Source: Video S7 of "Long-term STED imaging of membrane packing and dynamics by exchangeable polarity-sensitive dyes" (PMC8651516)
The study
The authors characterise NR4A, a Nile-red-based dye that binds membranes transiently and whose emission colour depends on lipid packing, for confocal and STED super-resolution microscopy of artificial and living-cell membranes.

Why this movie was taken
It applies the dye to small vesicles meeting a flat membrane. There are no cells. Vesicles extruded through 400 nm filters (LUVs) are imaged with a supported lipid bilayer on glass (DOPC:DOPE:DOPS 4:3:3); the vesicles are probably POPC:cholesterol 2:1, as in the companion experiments. Calcium chloride (10 mM) is added during acquisition in these experiments. Views are xz (side-on) sections at room temperature. The panels are unlabelled: apparently confocal left and 3D-STED right, with colour-coded GP above and grey intensity below. GP is a ratio of two emission channels; higher means tighter packing. The colour scale, scale-bar length and frame interval are not given; the printed clock is probably min:s. A title card comes first.

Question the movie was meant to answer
How do the vesicles and the bilayer, and their lipid packing, behave over time, and what can each imaging mode resolve?

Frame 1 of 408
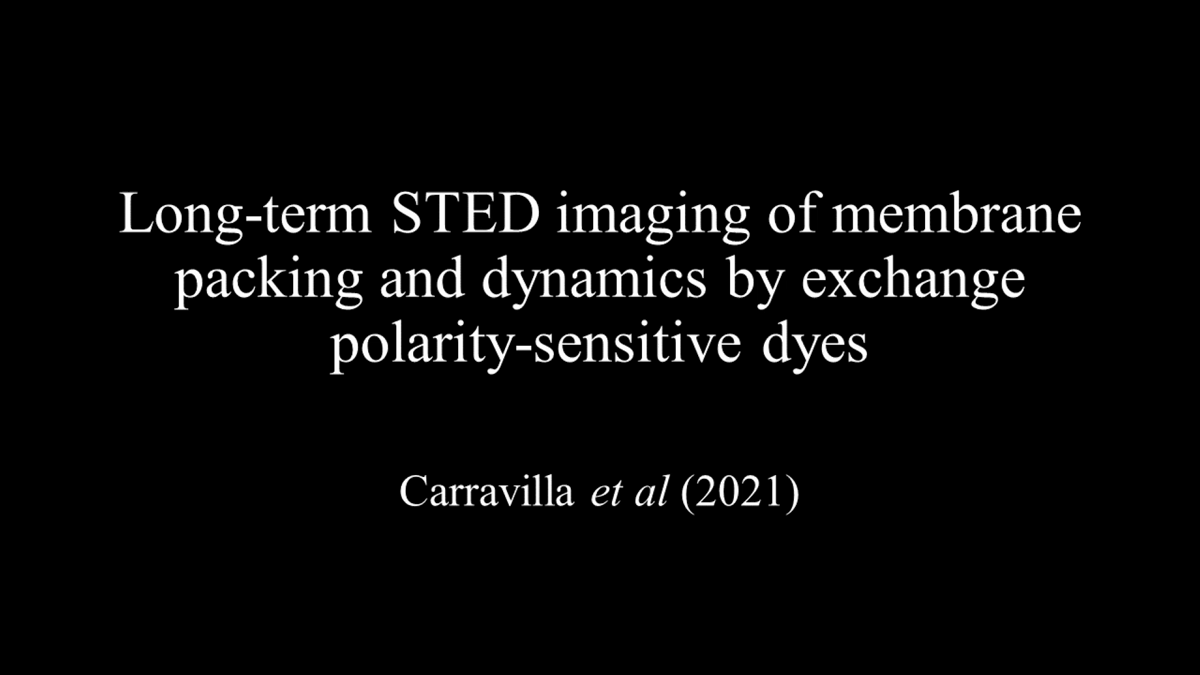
The system is a cell-free model of membrane docking and fusion: lipid vesicles a few hundred nanometres across meeting a flat bilayer supported on glass. The bilayer mixes DOPC, cone-shaped DOPE, which favours the bent intermediates of fusion, and DOPS, which makes its surface negatively charged. Its unsaturated chains should pack loosely. The vesicles, probably POPC with cholesterol, should be more ordered, because cholesterol straightens neighbouring chains and keeps water out. NR4A reports that difference: it emits at shorter wavelengths in tight, dry membrane, raising GP, and it exchanges with dye in solution, so bleached molecules are replaced during long STED recordings.

In other model membranes, calcium bridges anionic bilayers, drawing them together and promoting adhesion, hemifusion or full fusion; PE helps, while PC and cholesterol hold full fusion back [PMC13507246]. Here the PS is probably on the flat bilayer only, so calcium would have to link it to neutral vesicle lipid, and the connection may stall partway. A vesicle that only docks should keep its shape and its own GP; one that fuses should let its lipids spread and mix into the bilayer, and may then flatten. The side-on view tests this, and whether STED separates two membranes that confocal blurs together.

The opening frame is only the title card, so no membrane is visible yet, and neither the starting arrangement, the packing nor any calcium response can be judged.

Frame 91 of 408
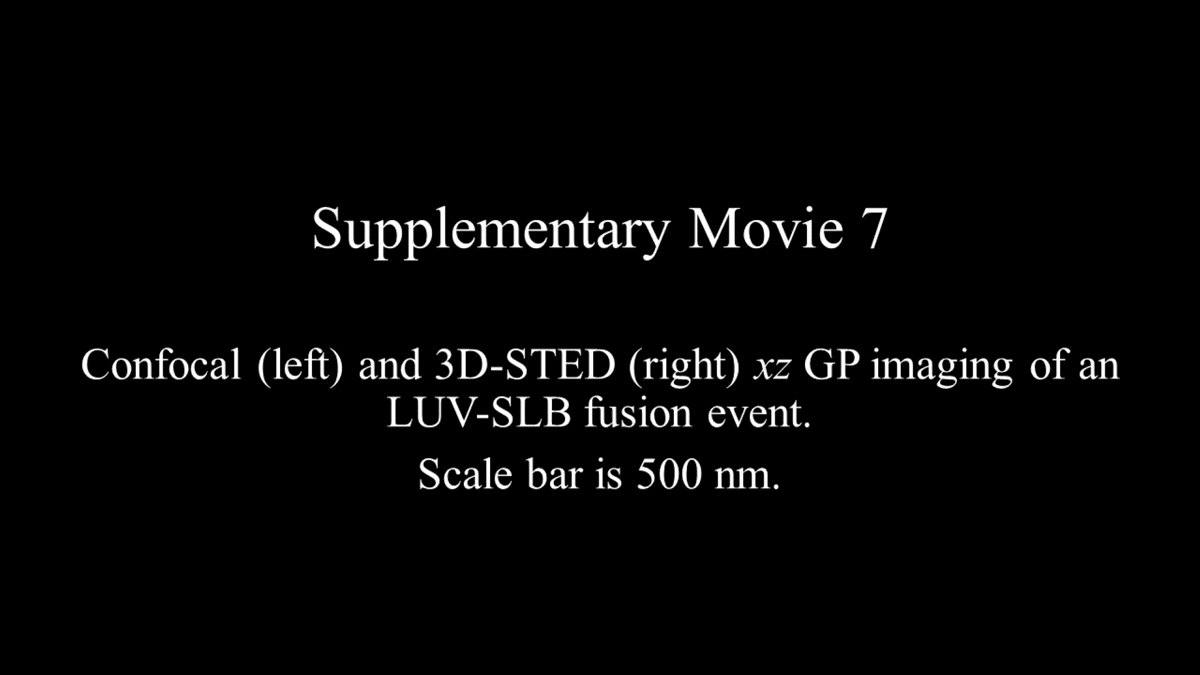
No membrane has appeared yet, but the authors' caption narrows what the system is expected to do: a single large unilamellar vesicle should fuse with the supported bilayer, rather than only dock. It also settles two open points, confirming confocal on the left and 3D-STED on the right, and giving the scale bar as 500 nm. A vesicle pushed through 400 nm pores should therefore span a little less than that bar, close to the axial blur of a confocal microscope, so only 3D-STED is likely to show its upper membrane apart from the bilayer beneath.

"Fusion" is the authors' reading, still to be tested. Full fusion should collapse the vesicle into the bilayer as its lipids spread away; hemifusion would join only the facing leaflets and could leave a vesicle-shaped remnant. A vesicle that bursts, detaches or drifts out of the section could also vanish, so its disappearance alone would not prove fusion.

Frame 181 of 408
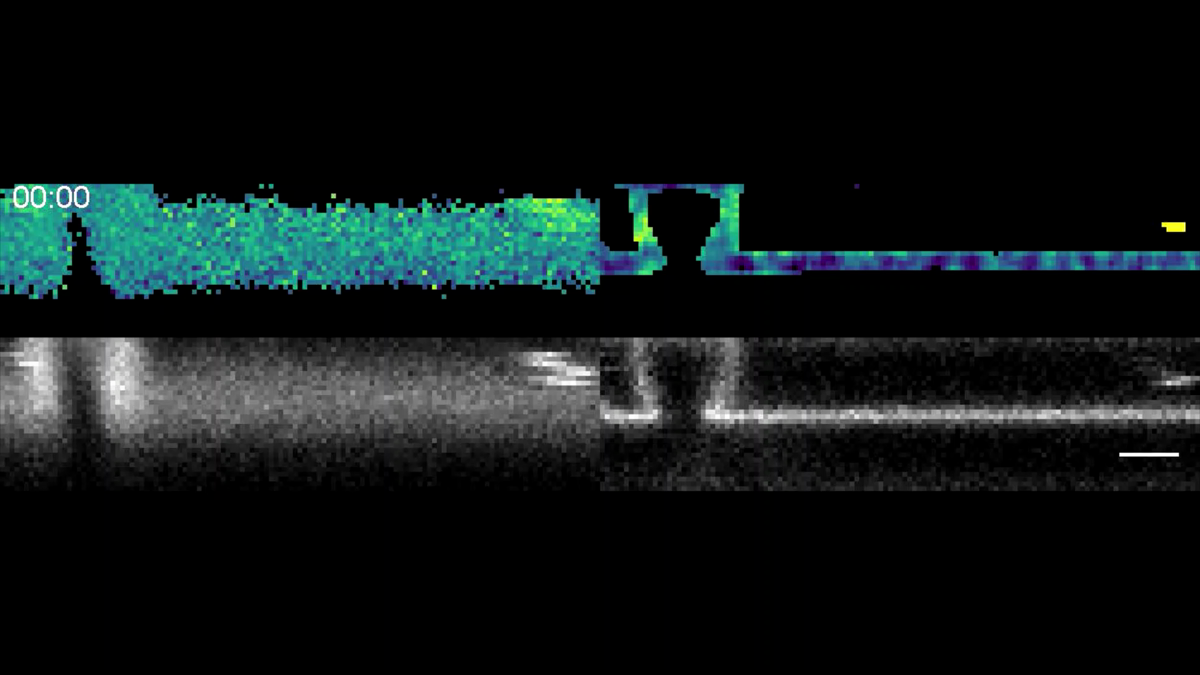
By the clock's zero point, the flat bilayer already opens into a large membrane compartment: in 3D-STED the bilayer line breaks, and walls rise from both edges like the Greek letter omega. This suggests a fused vesicle with an open neck, since a merely docked one should leave the bilayer unbroken beneath it. A membrane fold could give the same section, and the joining itself was not seen. At roughly 800 nm between walls, the compartment exceeds the vesicle size I predicted earlier. Confocal smears the bilayer vertically and hides the junction.

In STED, the walls have higher GP than the flat bilayer, as expected for cholesterol-rich lipid. Yet lipids usually mix across a micrometre within seconds, so a lasting difference would imply recent fusion, restricted exchange or an effect of membrane orientation on the dye.

Farther along, a separate high-GP object hovers above the bilayer, its streaks suggesting a vesicle moving during the scan, probably not yet docked.

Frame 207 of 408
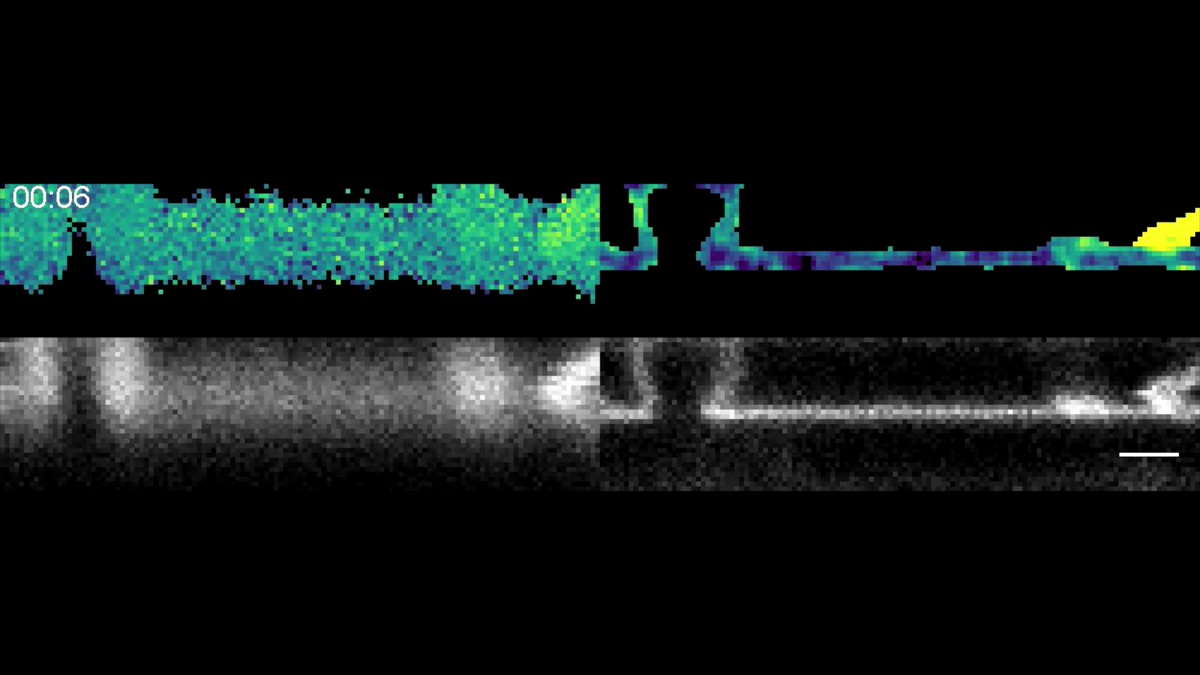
Vesicles are now arriving on the bilayer, and the first collapses within about a second of settling. At 00:02 streaks still lie above a bright, high-GP mass touching the membrane, so the moving vesicle was probably captured during that scan. By 00:03 it is a dome about 280 nm high, near the size expected after extrusion. By 00:04 it is a bright mound about 130 nm high, still capped by high GP. Through 00:06 the mound keeps that height while it dims and its GP falls between those of vesicle and bilayer; another high-GP object appears nearby from 00:05.

This fits fusion or hemifusion: vesicle lipids drain into the bilayer, mixing with loosely packed lipid and lowering local GP. The shape goes first here and the GP follows over two to three seconds, so a vesicle that burst and then merged is also possible. Nothing else lies on the bilayer at 00:04, so the later object is more likely a new arrival than the first vesicle rolling away. Calcium linking the bilayer's PS to vesicle lipid could drive the contact, though its addition is not visible. The mound suggests incomplete merging so far.

The omega-shaped compartment barely changes, and its walls keep their higher GP, weakening my idea of recent fusion with free lipid mixing there.

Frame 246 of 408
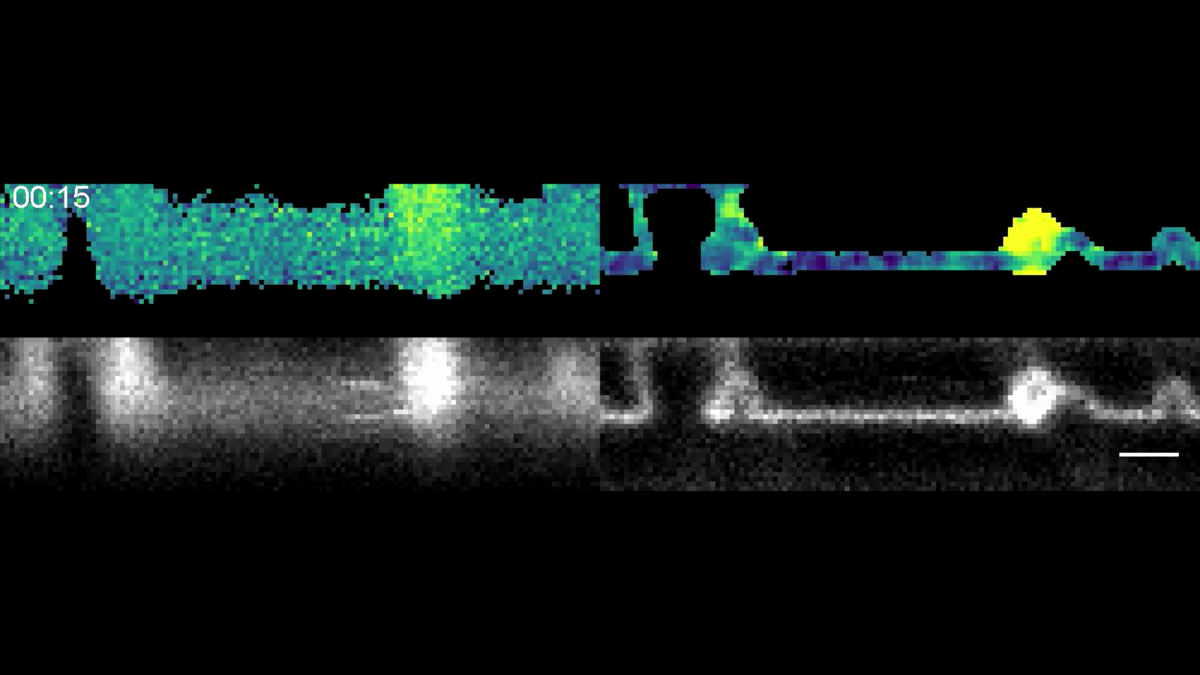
Newly arrived vesicles now exchange lipid with the bilayer faster than they lose their shape, while the first mound opens from beneath. A mobile high-GP vesicle touches the mound's flank at 00:07, wanders off and becomes steady near 00:10, its GP falling sharply as it does. Another lodges against the compartment's right wall at 00:08, bright and high-GP; by 00:11 it has dimmed and its GP matches that of the long-joined wall, yet it keeps a dark lumen. Both changes take one to three seconds. Lipid diffusing through a fusion site could mix over such small vesicles within about a second. Dilution of ordered lipid, to which NR4A responds with brighter emission, would explain both drops.

The first mound did not flatten as I expected of fusion. It rose to about 210 nm as a low-GP arch, and from 00:07 the membrane beneath it faded until its base lay open toward the glass, about 290 nm wide by 00:14. That favours full fusion with a widening pore over hemifusion, which should leave bilayer beneath, though local bilayer buckling could look similar. In the same study's recordings of larger vesicles, a high-GP vesicle turns into just such a low-GP, open-based arch, which supports this reading. The same process probably made the omega-shaped compartment.

At 00:15 a fresh vesicle sits against the arch, its high GP suggesting little mixing yet.

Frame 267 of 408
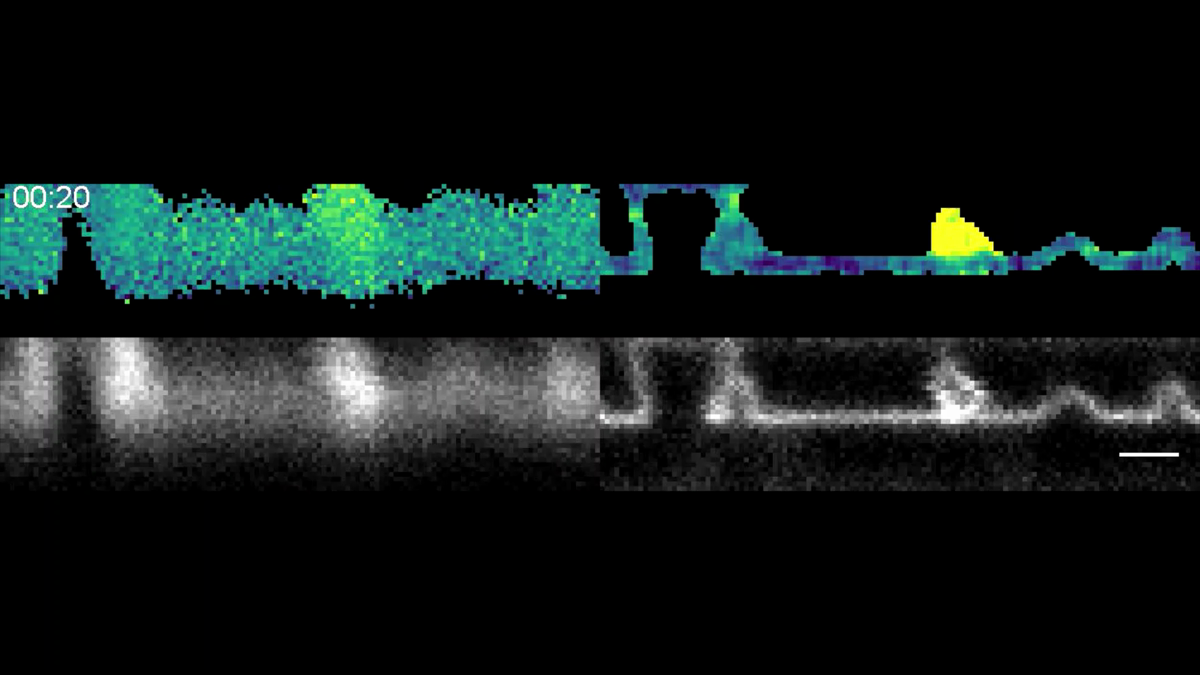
The new vesicle probes the bilayer without visibly fusing. By 00:16 it has left the spot beside the arch, and neither the arch nor the flat bilayer gains height or GP, as I would expect if its ordered lipid had drained in. A high-GP vesicle reappears beside the arch at 00:18, then shifts along the bilayer by roughly half a micrometre before 00:20. It is probably the same one, having detached or drifted out of the thin STED section; faint confocal streaks near the site at 00:17 fit a vesicle hovering nearby, though a second arrival is possible.

That motion looks slower than free diffusion in water, so weak, reversible contacts probably hold it near the surface, perhaps calcium bridges. Its distorted outline at 00:19 fits movement during the scan. Its GP remains high while the bilayer stays low, so little lipid is mixing, although the saturated GP scale could hide slight exchange.

The arch keeps its height, but its open base continues to widen, from about 330 nm at 00:15 to about 400 nm at 00:16 to 00:19, mainly on the side the vesicle had touched. The merged membrane is therefore still relaxing, over seconds, while the omega-shaped compartment persists with little change.

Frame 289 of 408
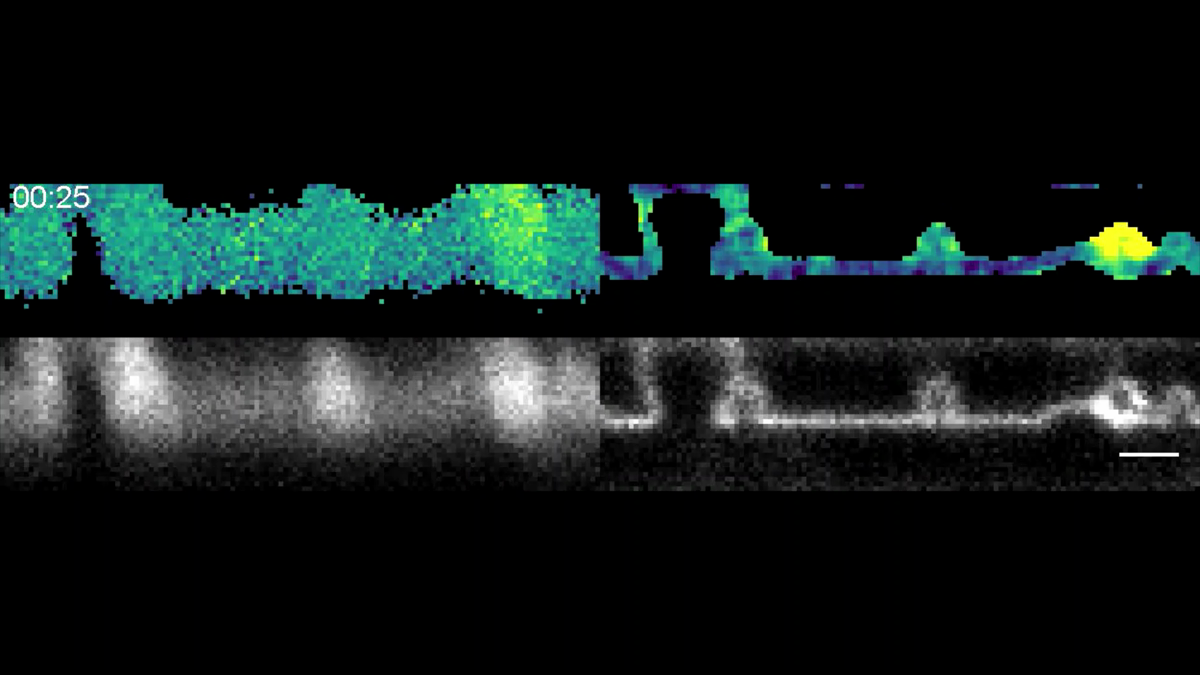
The vesicle that had been skimming the bilayer now mixes its lipid with it without collapsing, so its loose contacts became a lasting connection. At 00:20 it is distorted by motion and high in GP; by 00:21 it is a steady ring with lower GP, and by 00:22 it is dimmer, with the GP of the compartment's long-joined walls. Mixing within one to two seconds fits a lipid bridge whose narrow neck slows diffusion only modestly.

Through 00:25 its lumen stays visible in STED and the bilayer beneath it is almost as bright as the flat bilayer around it. This is compatible with hemifusion, in which the outer leaflets merge but the inner ones still separate the contents, and with a pore too small to resolve. Its GP stays above that of the flat bilayer, but so does the walls', so steep membrane may simply read higher; retained ordered lipid in the inner leaflet is not required.

Between 00:20 and 00:21 the arch sags from about 200 to 120 nm and its base spreads to about 500 nm, while its GP falls to that of flat bilayer. At 00:21 another high-GP vesicle briefly touches the low-GP vesicle beyond the arch and is gone by 00:22. At 00:25 a high-GP vesicle rests on the arch's far flank, its lower-GP base suggesting early mixing or simply overlap with the bilayer.

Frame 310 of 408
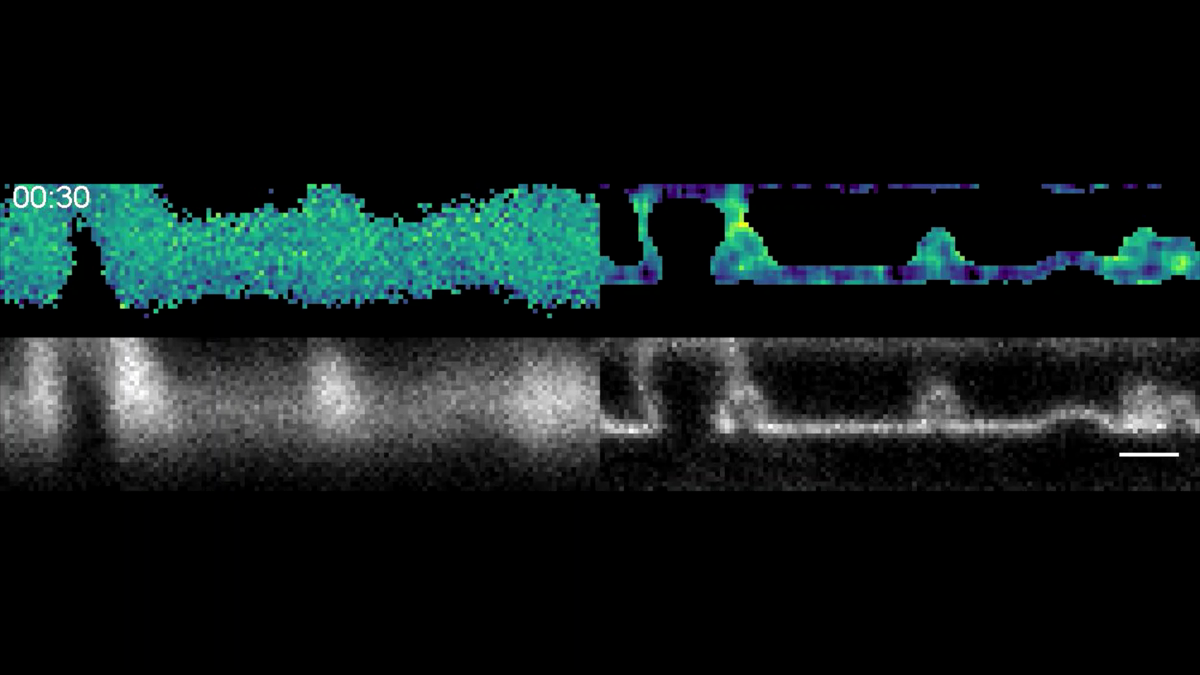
The high-GP vesicle on the arch's far flank lingers for about three seconds, then exchanges its lipid with the bilayer within roughly one. At 00:26 it hovers over unbroken low-GP membrane with a dark gap partly separating them, so the lower-GP base I noted at 00:25 was probably overlap rather than early mixing. It shifts, is smeared by motion at 00:27, and still has high GP at 00:28, resting against its lower-GP neighbour. By 00:29 its GP falls to the neighbour's level while a dome of similar height remains, which argues against simple departure. A replacement by a second vesicle between scans cannot be excluded.

A wait followed by fast mixing suggests that opening the lipid connection, not diffusion through it, is the slow step. The connection could instead run through the neighbour, which already shares the bilayer's low GP. The lumen is now indistinct, so hemifusion and full fusion cannot be separated here. Confocal GP falls too, but without resolving the contact.

The central vesicle keeps its height, but from 00:26 the membrane beneath its middle is about a quarter dimmer than the flat bilayer, where it had been nearly as bright before. A narrow pore opening four to five seconds after lipid mixing would explain this, turning hemifusion into full fusion; a change in the contact zone without a pore remains possible.

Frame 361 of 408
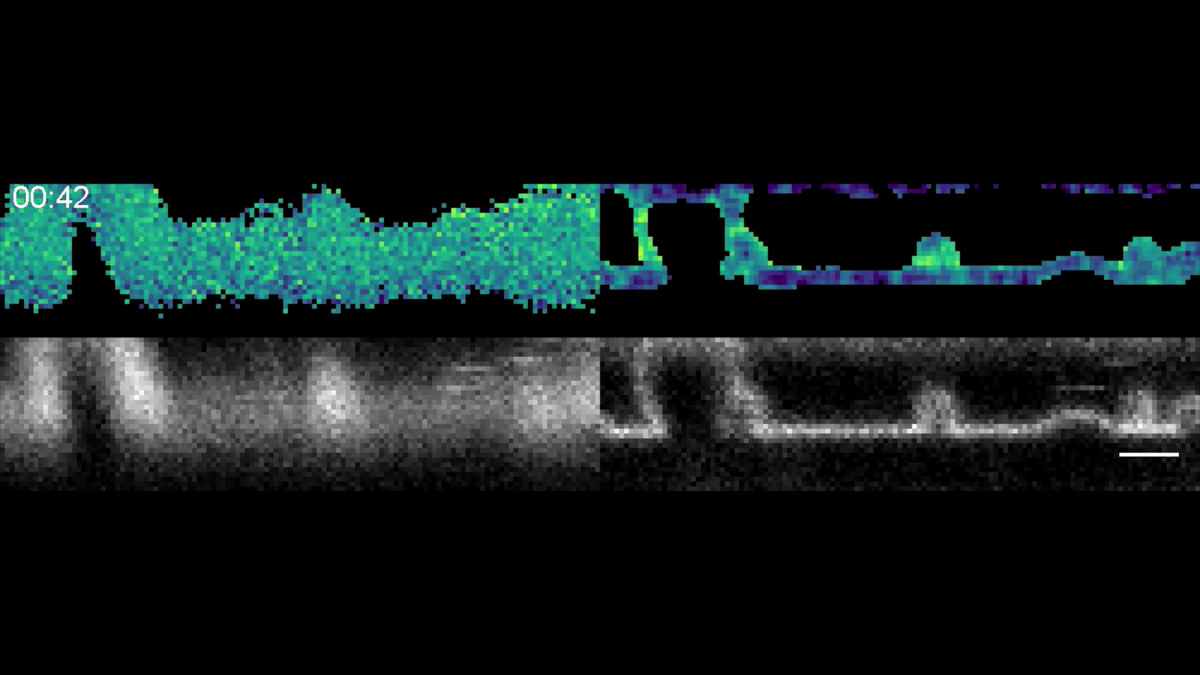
The system has settled into slow remodelling: over twelve seconds arriving vesicles make only brief contacts, and the merged structures outlast the fast lipid mixing. At 00:41 a bright, high-GP vesicle sits against the foot of the central dome, and another presses on the right-hand vesicle beyond the arch, where GP had begun to rise at 00:40. By 00:42 both are gone, leaving no lasting rise in GP or height, so they probably detached rather than fused.

The central vesicle keeps its height about 20 seconds after its GP fell, and the membrane under its middle stays about 30% dimmer than the flat bilayer. The persistence favours a narrow pore, although STED does not resolve its edges. In a protein-driven fusion assay, vesicles also fused into lasting three-dimensional shapes, so a standing dome need not mean hemifusion [PMC8071798].

The small vesicle against the compartment's right wall encloses a dark lumen until 00:41. At 00:42 the strip of membrane on the glass between it and the compartment has faded, leaving only its sloping outer side, so its lumen is probably joining the compartment's, though sideways drift is possible.

The compartment's upright walls keep high GP, while its roof and the bilayer stay low. Free diffusion should erase a lipid difference over this time, so membrane orientation relative to the light is a likelier cause than trapped cholesterol.

